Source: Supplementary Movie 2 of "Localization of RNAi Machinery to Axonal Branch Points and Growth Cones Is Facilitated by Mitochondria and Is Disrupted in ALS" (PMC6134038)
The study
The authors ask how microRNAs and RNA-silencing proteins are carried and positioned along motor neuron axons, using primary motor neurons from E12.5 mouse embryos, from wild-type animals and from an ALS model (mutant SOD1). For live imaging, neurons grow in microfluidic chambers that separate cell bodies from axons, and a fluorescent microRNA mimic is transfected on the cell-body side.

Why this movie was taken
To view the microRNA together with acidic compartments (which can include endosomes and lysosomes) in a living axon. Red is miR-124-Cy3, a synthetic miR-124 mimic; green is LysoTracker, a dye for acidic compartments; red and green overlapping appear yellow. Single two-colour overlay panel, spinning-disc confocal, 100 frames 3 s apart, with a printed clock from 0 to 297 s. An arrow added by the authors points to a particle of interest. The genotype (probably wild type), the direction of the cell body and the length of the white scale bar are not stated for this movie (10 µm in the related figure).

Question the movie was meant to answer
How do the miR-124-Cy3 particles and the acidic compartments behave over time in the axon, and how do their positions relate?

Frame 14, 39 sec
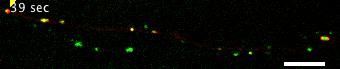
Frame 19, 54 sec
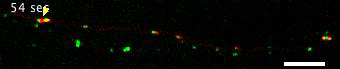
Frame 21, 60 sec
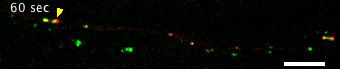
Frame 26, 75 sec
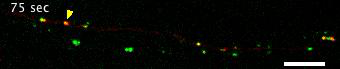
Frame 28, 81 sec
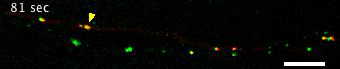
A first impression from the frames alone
Different miR-124 cargoes, including one going the opposite way, stop at the same few places along the axon. Seen: the arrowed carrier stalls at 99-135 s. An oppositely directed double-labelled spot later rests at about 213-270 s within roughly 1 µm of the same place, long after the carrier has left. About 5 µm further on, the first double-labelled particle pauses at about 21-45 s, and a fainter one pauses within about 0.5 µm of that place at 111-126 s. Past the bend, several mimic cargoes halt in turn beside the off-axis acidic compartment: an early spot at 42-81 s, a long-stalled particle at about 93-195 s, then the carrier at 213-230 s. Inference: the axon may have fixed pause sites, such as microtubule ends, docked mitochondria, ER contacts, swellings or local translation sites, that hold mimic cargo of either direction. This would explain stalls with no visible organelle in contact better than crowding does. Several cargoes share one track, so chance coincidence must be excluded.

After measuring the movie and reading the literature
Do microRNA carriers share stopping places in axons?
In one filmed mouse nerve fibre, three pairs of microRNA-carrying particles rested within 1 µm of each other at different times, but chance alone would give about as many such matches.

Tests that came out against the claim, or could not be run, come first. If cargoes share fixed stopping places, pauses should cluster beyond chance. Across one axon and 20 hand-listed pauses, 7 of 138 eligible pairs fell within 1 µm, against about 4.7 by chance (p 0.17-0.19); with doubtful identities removed it was 4 against about 3.4. For cargo going opposite ways, the most striking part of the note, 2 of 53 pairs matched against 2.1 expected, and a match as close as the reported one arises by chance 71% of the time. Causes could not be tested: the movie has no mitochondrial, microtubule or ER marker, and the only other movie is an uninformative growth cone.

What is seen is partly as described. On a kymograph of the traced axon, which matches the authors' Fig 5B, the arrowed retrograde carrier rests at 99-132 s and an anterograde spot later rests and wanders with its median 0.6 µm away. About 5 µm on, two retrograde particles rest 0.37 µm apart at different times. A third pair, past the bend, lies 0.7 µm apart.

The account of cargoes halting in turn beside the off-axis acidic compartment fails. At 213-230 s the carrier is creeping, 3-5 µm short of it, and the compartment itself shifts by about 2 µm. The early spot and the long-stalled particle there may be one object, hidden for about 20 s by a brighter one.

Some results lean the other way. A smaller set of 16 pauses gave p 0.025-0.06 within 1 µm. Among 27 detector settings, pauses of at least 7 frames gave 3 matches against about 1 (p 0.04-0.07) at lower thresholds but p 0.09-0.36 at the highest; over all settings p ran from 0.04 to 0.73. The test would usually expose 6-10 sites holding every pause, but has only 13-38% power if half the pauses use sites. Particles also cross the sites without stopping.

Chance is therefore the simplest account, and sparse obligatory stopping places are unlikely; part-time or dense ones remain possible. For those, the source paper already names a candidate: its Fig 6H legend says the mimic stops at stationary mitochondria, and Fig 7 models anchoring there. The nearest opened paper, PMC3103415, showed shared axonal pause sites for synaptic cargo against randomised axons. All that would be new is the cargo, and this single axon does not establish it.

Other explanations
1. Weak or numerous preferred sites, most likely stationary mitochondria (about 20%). For: Fig 6H's legend says the mimic stops at sites of stationary mitochondria, and the Discussion calls halting with stalled mitochondria a possibility; Rab7 endosomes pause on mitochondria; WT density is about 0.3/µm (Fig 6J), so many sites fit. Against: clustering unproven; no mitochondrial channel here; in Fig 6H some arrowed stops lie beside rather than on the green tracks, by eye.
2. Microtubule ends, swellings, ER contacts or translation sites (about 8%). For: C. elegans vesicles pause or traverse at the same locations, taken as microtubule ends. Against: no marker here, clustering unproven.
3. Cargo meeting resting cargo (about 7% as main cause; may explain S 86-88 and S 234-240). For: R1 stops where a spot may already rest; the carrier group passes S 86 while a spot rests there. Against: cannot explain S 110 and S 133, empty of resting cargo for a minute or more.
4. Off-axis acidic compartment as a stop: not supported.
5. Codec or display artefact: unlikely; the same pauses are in the authors' kymograph.

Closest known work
PMC3103415 (opened passages): nearest. Synaptic and active-zone vesicles share axonal pause sites; several pause at one site sequentially or simultaneously, beyond randomised model axons (47.9% against 24.5%). Same: phenomenon and test. Differs: cargo, sample of hundreds of pauses, synapse formation.
PMC7873188 (opened passages): C. elegans vesicles traverse or pause at the same locations, taken as microtubule ends, in both directions. Differs: organism, cargo.
PMC6333918 (opened passages): Rab7 late endosomes, some RNA-bearing, often pause on mitochondria in axons. Differs: repeated use of one site not tested in the passages read.
PMC6134038 (source, opened): miR-124-Cy3 stops at stationary mitochondria.
PMC6823667 (abstract only): crowding as an obstacle.
Left as new: only that microRNA-mimic carriers of both directions might reuse sites, which this movie does not establish.

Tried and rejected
Drifted axon trace, replaced. Clustering tested with uniform, within-extent and whole-track-shift nulls, 27 detector settings and opposite-direction pairs only with power simulation: no robust excess. Short-gap low p values rejected because fragments of one pause can count twice. Off-axis compartment as cause rejected. Video_1 uninformative. Three searches for shared pause sites found no microRNA-cargo case in the titles and abstracts returned. Could not be run: tests against mitochondria, microtubule ends, ER or translation sites (no marker), and replication in other axons (no other axon movie).

